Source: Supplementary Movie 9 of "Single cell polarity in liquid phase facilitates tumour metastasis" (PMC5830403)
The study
The authors examine how human tumour cells are organised while detached and floating, neither adhering nor migrating. They follow ezrin, a protein linking the plasma membrane to actin, in cell lines and patient samples, and test whether its distribution matters for metastasis.

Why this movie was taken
It is part of the basic description of ezrin distribution in detached cells, here around cell division. It shows SkMel2 human melanoma cells expressing ezrin-GFP on a non-adhesive, poly-HEMA-coated substrate. The cells had been blocked with nocodazole; the first frame starts 1 hour after release. The only marker is ezrin-GFP, displayed in a dark-red to bright-yellow/white scale that appears to follow intensity (the colour scale is not explained). There is a single panel; each frame is a 2D projection of a confocal stack, with x, y and z axes drawn at top left. Stacks were taken every 5 min; the printed clock is hh:mm and runs from 00:00 to 04:00 over 49 frames. Scale bar 10 µm.

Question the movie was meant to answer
Where is ezrin in a cell that divides without attachment, and does its distribution change over time?

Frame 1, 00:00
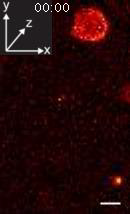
The melanoma cell has no substrate to grip, so its shape depends on its own cortex, a thin actomyosin shell under the plasma membrane. Ezrin ties the two together: from other work, it sits folded and inactive in the cytoplasm until PIP2 binding and phosphorylation of its C-terminal threonine open it, letting one end hold membrane proteins and the other F-actin. In other dividing cells, active ERM proteins help stiffen the cortex for mitotic rounding. Nocodazole depolymerises microtubules and holds cells in mitosis; after washout the spindle can re-form and the cell can divide. The movie asks whether ezrin stays evenly spread through that division or gathers on one side.

At the start the cell is a single, nearly round body about 17 µm across, with no furrow. Ezrin-GFP forms many small puncta around the whole periphery over a diffuse signal, somewhat stronger along part of the edge but without a dominant pole. The puncta are probably microvilli or small membrane folds, where ezrin commonly concentrates, though vesicles near the surface are possible. The cell is probably still in mitosis before anaphase, but roundness is no proof in a detached cell, and neither DNA nor spindle is labelled.

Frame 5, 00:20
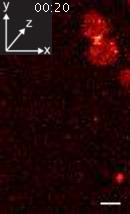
The cell has gone through anaphase and into cytokinesis, which confirms that it was in mitosis at the start. It stayed round with peripheral ezrin puncta until 00:15, then within one 5-min step became two lobes about 13 and 15 µm wide joined by a narrow neck. No substrate traction was needed, so the cell's own cortex probably did the work: in other animal cells the anaphase spindle activates RhoA at the equator, and actin and myosin II contract there as a ring.

Ezrin-GFP is now strongest at this neck, while the outer surfaces keep only scattered puncta, so its distribution has shifted from the whole periphery to the division site. Ezrin may bind the dense furrow actin and anchor the ingressing membrane to it; in other cells, ERM proteins are also dephosphorylated at the poles in anaphase. Folded, closely apposed membranes summed in projection could add to the brightness. Whether the daughters have separated cannot be judged yet.

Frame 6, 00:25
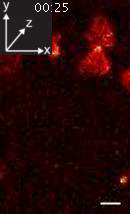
The daughters are late in furrow ingression, and most of it was evidently done by 00:20: the outline of the waist has narrowed only from about 9 to 8 µm since then. What has changed more is the shape of the daughters, which now taper toward the waist like an hourglass. The contractile ring has probably closed close to its limit, leaving a thin intercellular bridge around the compacted midzone microtubules, although the blurred projection cannot resolve one. With nothing to grip, the daughters cannot be crawling apart, so the taper probably reflects tension at the ring and softer polar cortex, although rotation of the floating pair could exaggerate it.

Ezrin-GFP stays brightest at the waist but its patch has shrunk by almost half, from about 5 to 3 µm long, to a compact spot on the lower daughter's tip, as expected if it remains attached to the closing ring's actin and membrane. Smaller clusters lie on one flank of the upper daughter and at one outer corner of the lower, so each keeps some cortical ezrin away from the division site, without a clear pole. Abscission cannot be judged; in other cells it often takes an hour or more after furrowing.

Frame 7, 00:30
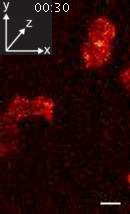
The daughters no longer form a tapered hourglass. They have become blunter and now lie against each other along a broad front, so the pair is a compact body about 26 µm long. Because the furrow had nearly closed, the daughters have probably relaxed from ring-driven tension and come together side by side, perhaps held by the bridge and by cell-cell adhesion. Rotation could also overlap them in projection, and furrow regression cannot be excluded without a membrane or DNA marker.

Ezrin-GFP still has its brightest compact spot between the daughters, which favours a persisting division site over regression. Puncta have become more evident on both outer flanks, so ezrin is probably returning to the daughter cortex, still without one clear pole.

Another two-lobed body has drifted in, as expected of unattached cells. Its ezrin is strongest at one lobe's outer end rather than at the junction, but its history is unseen, so it may be daughters or a chance doublet.

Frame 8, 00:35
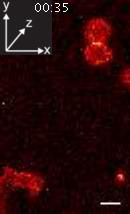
The daughters have rounded up into two distinct spheres, each about 13 µm wide and meeting at a clear cleft. This makes furrow regression unlikely, and the compact shape at 00:30 was probably in part overlap of a tilted pair. Rounding without a substrate suggests that cortical tension has evened out over each daughter now that ring pulling has ended.

Ezrin-GFP still peaks between the daughters, but as a short bar about 5 µm long across the junction instead of a spot. It could lie in the furrow remnant around the bridge or in the two membranes pressed together, where two cortices add their signal; one marker cannot separate these. The lower daughter has also regained puncta around much of its outer edge, while the upper remains more diffuse, so cortical ezrin is probably recovering unevenly. Neither has a clear outer pole.

The neighbouring body has shifted by tens of micrometres, too far for crawling in 5 min, consistent with passive drift.

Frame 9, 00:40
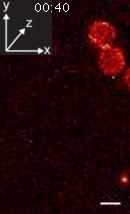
The daughters remain paired but touch over a narrower front. Their centres are now about 15 µm apart, up from about 11 µm, while each stays round and about 13-14 µm wide. The pair's axis has also swung, so much of this separation probably comes from the floating pair turning more side-on, with some real loosening possible. Their staying together through the turn suggests a mechanical link, either the intercellular bridge or adhesion, but neither is resolved.

Ezrin-GFP persists at the junction as a short cluster of bright puncta even though less membrane now overlaps. This weakens simple overlap as its sole source and favours ezrin held in the furrow remnant or at a small contact. The upper daughter, diffuse at 00:35, now has clusters on one flank and at its outer end, while the lower has puncta mainly along one side. Cortical ezrin is therefore probably rebuilding in patches in both daughters, although turning may also have exposed existing ones. Neither yet has a single dominant outer pole.

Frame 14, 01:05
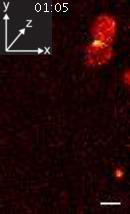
The daughters stay paired while ezrin shifts from scattered cortical patches to one dominant accumulation. Through 00:55 both carried changing puncta around their edges. At 01:00 the lower daughter's ezrin lined one flank up to the junction, and by 01:05 a compact patch about 6 µm wide, the brightest signal so far, sits at one side of the junction, with few strong puncta elsewhere.

Ezrin-rich membrane and actin may be gathering by cortical flow, or active ezrin may be stabilised there. However, a turning pair could also present the flank's ezrin edge-on, or stack patches from both daughters. It could therefore be an emerging pole or bridge-associated membrane, and only persistence will tell.

The junction signal nearly vanished at 00:45 before returning, so my earlier case for steady retention in the furrow remnant was too strong. Both daughters also look less round, perhaps from relaxing mitotic cortical tension or from tilt. Abscission remains unresolved.

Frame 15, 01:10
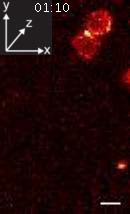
The dominant ezrin accumulation has passed its first test of persistence. It stays at the same side of the junction while the pair drifts several micrometres and turns by roughly 20°, so it is probably a real structure carried with the daughters rather than a chance overlap. It is still about 5 µm long, only slightly narrower and brighter than at 01:05, so it has held its extent rather than clearly gathering in more ezrin-rich membrane and actin. Whether it belongs to one daughter's cortex, both, or the bridge region cannot be resolved.

The upper daughter also carries a separate row of puncta along its junction-facing edge and opposite flank, while the lower has only weak clusters, mainly at its outer end. Cortical ezrin is therefore still distributed over several sites, and neither daughter has clearly settled on one pole. The upper daughter looks round again, so its elongation at 01:05 was probably tilt or movement rather than lost mitotic tension.

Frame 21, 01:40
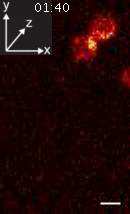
Ezrin in the lower daughter is now concentrating into a single recurring patch, which looks more like an emerging pole than a furrow remnant. The patch left the junction by 01:15 for that daughter's outer end, lay along its outer edge at 01:20, loosened into puncta at 01:25, then reappeared strong and compact near the junction from 01:30. At 01:40 it is about 4 by 7 µm, on the junction-facing side, with only weak ezrin elsewhere. My 01:10 reading of a structure fixed beside the junction was therefore too firm.

The daughter may be rolling against its sister and carrying an ezrin-rich cap, or the cap may be dispersing and re-forming through cortical flow and ezrin turnover; 5-min sampling cannot separate these.

The upper daughter shows a weaker bias: flank clusters early, a diffuse pattern at 01:30–01:35, and now puncta along its lower edge. The two are thus probably polarising unequally. They stay paired while their axis swings, but a bridge is still not resolved.

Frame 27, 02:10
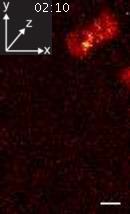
The lower daughter keeps regathering ezrin into one main accumulation, but has not held it at a fixed position relative to its sister. The patch gave way to weak bands at both the junction and the outer end at 01:45, lay compact toward the outer end at 01:50–01:55, then appeared beside the junction at 02:00. It was brightest at 02:05, about 5 by 3 µm, and has now loosened into a row of puncta on the junction-facing side.

Its repeated departures argue against a fixed furrow remnant. Rolling could carry a lasting cap back and forth, but the split at 01:45 suggests that ezrin-rich cortex also disperses and regroups, perhaps through actin flow and ezrin turnover.

The upper daughter formed its own patch, about 4 µm long, just as its sister's broke up at 01:45, so for one frame it was the more polarised of the two. The patch was brighter at 01:50, when both daughters were polarised, and then gave way to a diffuse, peripheral pattern with scattered puncta. The upper daughter can therefore gather ezrin too, but apparently does not maintain the asymmetry. The daughters remain paired, with abscission unresolved.

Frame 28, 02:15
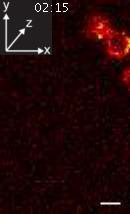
The ezrin-rich daughter now carries its strongest ezrin on the side away from its sister, while the junction is weak, which fits an outward-facing pole better than a furrow remnant. The accumulation is a band at least 8 µm long on the outer edge, cut off by the field edge, so its full extent and any contribution from beyond it are unknown. Puncta continue along a neighbouring edge around a dim centre, showing that ezrin is mainly cortical and the asymmetry still incomplete.

The other daughter has two compact clusters, one at its margin, over diffuse signal.

The pair stayed together while drifting about 8 µm and swinging its axis by roughly 80–100°. Either direction of turn fits, so my "lower" and "upper" labels cannot safely be carried through this interval. If the ezrin-rich daughter is the same one, rolling could have carried its patch outward; otherwise ezrin has reorganised in both daughters, through cortical flow or turnover.

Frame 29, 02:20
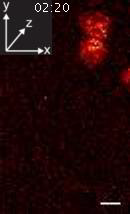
The daughter that probably carried the outer band, now the lower one if the pair took the shorter turn of about 45°, still has the strongest ezrin. That ezrin now forms a cluster of separate puncta about 7-8 µm wide on its junction-facing half, with its outer end diffuse. My 02:15 preference for an outward-facing pole was therefore too firm.

The simplest explanation is rolling: a cap seen edge-on at 02:15 adds up to a bright band around a dim centre, whereas the same cap seen nearer face-on would resolve into puncta across the cell. That fits ezrin in many microvilli or small folds grouped on one region of cortex. Partial dispersal and regrouping through cortical flow or ezrin turnover would look similar.

The sister carries more scattered puncta, mainly along one flank, over diffuse signal, so it remains less polarised. The daughters stay paired while drifting about 7 µm; the neighbouring body barely moves, so the pair itself has moved.

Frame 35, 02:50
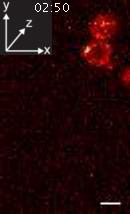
The lower daughter now builds a sharply asymmetric ezrin cortex, but still does not hold it in one place relative to its sister. Its puncta gathered into a bright cap about 5 µm wide facing the junction at 02:25, spread along the junction at 02:30, then lay as a 7–12 µm band on the outer end at 02:35–02:40. By 02:45 they formed a thin arc on one flank, where a smaller, weaker patch remains at 02:50.

The pair's axis swung too little to explain these moves, so this daughter probably rolls against its sister or regroups ezrin by cortical flow and turnover; an unseen exchange of places between 02:30 and 02:35 is also possible. The thin arc around a dim centre supports a cortical cap seen edge-on.

The upper daughter held a junction-facing patch at 02:35–02:40, then returned to scattered puncta, so its polarity again looks transient. The lower now looks angular, with a small corner protrusion, perhaps a local membrane extension or an adhering fragment. The daughters remain paired; abscission is unresolved.

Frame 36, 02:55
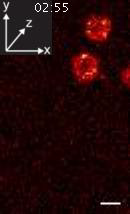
The daughters have come apart: a dark gap of about 5 µm now separates them, and their centres are roughly 21 µm apart, up from about 14. Two touching cells of 13–15 µm could not look that far apart just by turning, so the contact has really been lost. Abscission, about 2 h 35 min after furrowing, followed by drift is the likely cause. A thin, ezrin-poor bridge could still span the gap unseen, and cell-cell adhesion may have held the pair until now.

The lower daughter has rounded up and lost its corner protrusion, consistent with its angular shape having come partly from pulling at the contact. Its ezrin is split between a bright cluster about 4 µm wide facing the sister and a row of puncta on the opposite side, so it has no single pole. The sister-facing cluster could be a bridge remnant or just cortical microvilli. The upper daughter has gathered several clusters around its margin, so the two are now less unequal.

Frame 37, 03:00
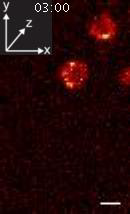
The daughters are now clearly separate cells. The dark gap has widened from about 5 to 13 µm and their centres from about 21 to 27 µm, as the lower one drifted about 7 µm and the upper only about 2 µm. This strengthens the case for completed abscission, although a thin ezrin-poor tether could still escape detection.

The upper daughter, until now the less polarised, has exchanged its marginal clusters for one compact ezrin patch about 4 µm wide at its lower edge, with diffuse signal elsewhere. Ezrin asymmetry can therefore appear without visible contact with a sister. Cortical flow or local ezrin activation could have gathered it, or rolling may have stacked clusters edge-on, so persistence matters. Its opposite end tapers, perhaps a weak protrusion or movement during the stack.

The lower daughter stays round, with clusters at two opposite ends and puncta between, so the inequality has reversed. Neither cell's patch points directly at its sister, which gives little support to a taut bridge.

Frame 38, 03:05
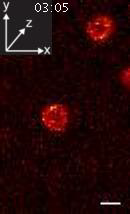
The daughters now behave as independent floating cells, so abscission is very probably complete. The lower one moved about 23 µm in 5 min, taking their centres from about 27 to 49 µm apart, while its sister shifted only 1-2 µm. A taut bridge should have dragged both. The traveller stays round without a visible protrusion, so a local current probably carried it rather than crawling.

The upper daughter's single patch has failed the persistence test: its ezrin now forms puncta around most of the margin and a few short bars within, over a dimmer centre. The patch may have dispersed as ezrin turned over or cortical flow relaxed, or rolling may have turned a stacked, edge-on cluster more face-on. Its tapered end has also gone, so that was transient or motion during the stack.

The lower daughter keeps one cluster about 3-4 µm wide near its upper edge, but its opposite cluster has broken into weak puncta. This leaves it with a mild one-sided bias, so separation alone has not given either cell a clear, stable pole.

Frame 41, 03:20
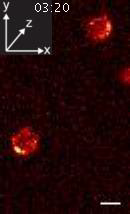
Both separated daughters are now gathering ezrin on one side, the first time since they parted that clear asymmetry appears in the two at once. They had also done so briefly while paired, at 01:50 and 02:35, but now neither has a sister in contact to maintain the bias. At 03:10 both still had mainly scattered peripheral puncta, with a small cluster on the lower cell. By 03:15 the lower had a bright cap and the upper a weaker arc on one flank.

The lower cell's cap, about 6-7 µm long, persists at 03:20 after the cell drifts roughly 17 µm, but its direction has changed by about 110°, to face away from the sister. A tumbling cell carrying a stable ezrin-rich cortical domain is the simplest explanation; dispersal and regrouping within 5 min remains possible. The upper cell barely moves and keeps its arc on the same flank, now sharper, as if ezrin is still accumulating there, perhaps through cortical flow or local activation. Weak puncta remain elsewhere in both, so polarity is incomplete, and earlier patches lasted no longer than this.

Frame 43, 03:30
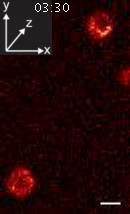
The two daughters diverge again: the upper keeps a one-sided ezrin domain while the lower loses its clear cap, so separation alone does not stabilise polarity in both. The upper cell's flank arc became a compact, bright cap about 5 µm wide at its lower edge by 03:25, then a beaded band about 8 µm long on its lower flank at 03:30. A bias now lasting 15 min, shifting as the cell drifts about 5 µm out and back, fits one ezrin-rich cortical domain carried by a rocking cell, though flow along the cortex could also move it. Puncta on its opposite flank show the asymmetry is partial.

The lower cell's cap broke into several clusters around the margin at 03:25 and is now a loose ring of weaker puncta inside its outline. Ezrin has probably dispersed through turnover or relaxed cortical flow, although tumbling could have turned the cap face-on, and partial loss of focus could mute it. The cell remains round while drifting about 20 µm, again without visible protrusions.

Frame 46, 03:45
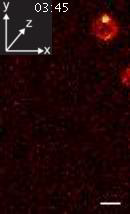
The upper daughter now carries one ezrin accumulation gradually round its margin while drawing it into a compact spot, again without contact with its sister. By 03:35 the lower-flank band had been replaced by an arc about 6 µm long on roughly the opposite side, which became a cluster at 03:40 and a bright spot about 4 µm across at 03:45. The near-reversal between 03:30 and 03:35 could be tumbling, or dispersal and regrouping within 5 min. After that the accumulation advances the same way by only about 20–30° per step, as expected if a slowly turning cell carries one lasting ezrin-rich domain, although flow along the cortex would look similar.

The shortening of the arc suggests that ezrin-rich membrane and actin are gathering, perhaps by cortical flow or local ezrin activation, but an edge-on tilt could also sharpen it. The spot is no brighter than the 03:25 cap, and a weaker arc now lies on the opposite margin, so the cell as a whole has not become more one-sided. A bias, though not a fixed direction, has now lasted about 30 min.

The lower daughter kept scattered puncta, with one small marginal cluster at 03:35, and had left the field by 03:40, probably by drift, so its later polarity is unknown.

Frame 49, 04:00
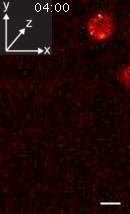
The remaining daughter loses its dominant ezrin pole as the movie ends. At 03:50 its cap has turned slightly further and shrunk by about a third, though its core is still bright. By 03:55 only a small punctum remains there, while puncta and short bars line the margin, strongest on the opposite side. At 04:00 these have thinned to a cluster about 3 µm wide, with a few isolated puncta. The cell stays round, about 13 µm wide, and shifts only 1-3 µm.

The cell's overall ezrin signal hardly changes, so ezrin has probably been redistributed rather than lost. A cap turned face-on should add bright puncta across the centre, as at 01:30 and 01:50, but the centre stays dim, and a projected stack should also show a cap on the far side unless the stack stopped short of it. Dispersal through ezrin turnover or relaxed cortical flow is therefore more likely than rolling.

The bias in this cell lasted about 35 min. Overall, ezrin moved from the whole periphery to the furrow, then formed recurring but unstable one-sided accumulations in the daughters. Attachment is not needed to form them, but this division ends without a stable pole.

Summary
A floating cell is shaped mainly by its own actomyosin cortex, which ezrin can link to the plasma membrane. At 00:00 the melanoma cell was round, with ezrin-GFP puncta, probably microvilli or small folds, around its whole periphery. At 00:20 it furrowed without substrate traction, and ezrin was strongest at the division site. By 00:35–00:40 the daughters were round, with ezrin at their junction and patchy puncta returning elsewhere. From 01:05 ezrin repeatedly gathered into one-sided patches, mostly in one daughter, then loosened or reappeared elsewhere. Cortical flow, local activation and turnover could explain this, but rolling could mimic much of it. The daughters lost contact at 02:55 and drifted apart, probably after abscission, a step at which non-transformed fibroblasts stall in suspension [PMC5823655]. Both were biased at 03:15–03:20, but the lower one lost its cap by 03:30 and left the field by 03:40. The upper kept a bias of changing direction for about 35 min, with bright caps at 03:25 and 03:45, and ended at 04:00 with only a small cluster and isolated puncta.

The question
The movie answers this partly. It clearly shows redistribution: ezrin is around the whole periphery at 00:00, strongest at the furrow and waist at 00:20–00:25, and still at the daughters' junction at 00:40. One-sided accumulations then appear both during contact (01:05, 02:05, 02:15) and after separation (03:00, 03:15–03:45). Neither attachment nor contact with a sister is therefore needed to form them. The movie does not show a stable pole: patches shift and disperse, and 04:00 is only weakly asymmetric. Projection, rolling and 5-min sampling leave the pole's true lifetime unresolved, as does having one nocodazole-treated division and no membrane, actin or phospho-ezrin marker.

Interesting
First, ezrin poles may be repeatedly assembled and lost, as if the daughter cortex is excitable and not yet locked into polarity. I am moderately sure that patches change, less sure that they all dissolve; the loss after 03:50 is the best case. In the study's 5-h movie of SkMel2 cells on the same substrate (Supplementary Movie 4), one cell keeps compact ezrin for almost the whole time, while a neighbour alternates between a ring and a cap, so instability is not special to new daughters. Suspended tumour cells are reported to hold old poles for hours but rarely make new ones [PMC6744547], so division may erase a pole that is hard to rebuild. Faster 3D imaging with membrane and actin markers, plus photobleaching and myosin II inhibition, would separate rolling, flow and turnover.

Second, sisters often differed, and which was more polarised changed (01:45, 03:00, 03:30). This argues against a permanent fate difference, but identities are uncertain around 02:15 and 02:35. In suspended cells the pole is reported not to align with the centrosome, whereas division scars can trigger cortical polarity in other systems [PMC6744547]. Photoconverting one daughter, with midbody and centrosome markers, could test for inheritance or a scar-based cue.

Third, the mother's peripheral ezrin folds may supply membrane for division. The daughters' outlines need roughly 17–29% more smooth surface than the mother's, depending on where the blurred edge is drawn, and outer puncta were sparse at 00:20. Confidence is low, because recycled internal membrane also restores surface area before abscission in other mammalian cells [PMC2198941]. Membrane labelling with 3D surface measurement, or electron microscopy of microvilli, could test it.

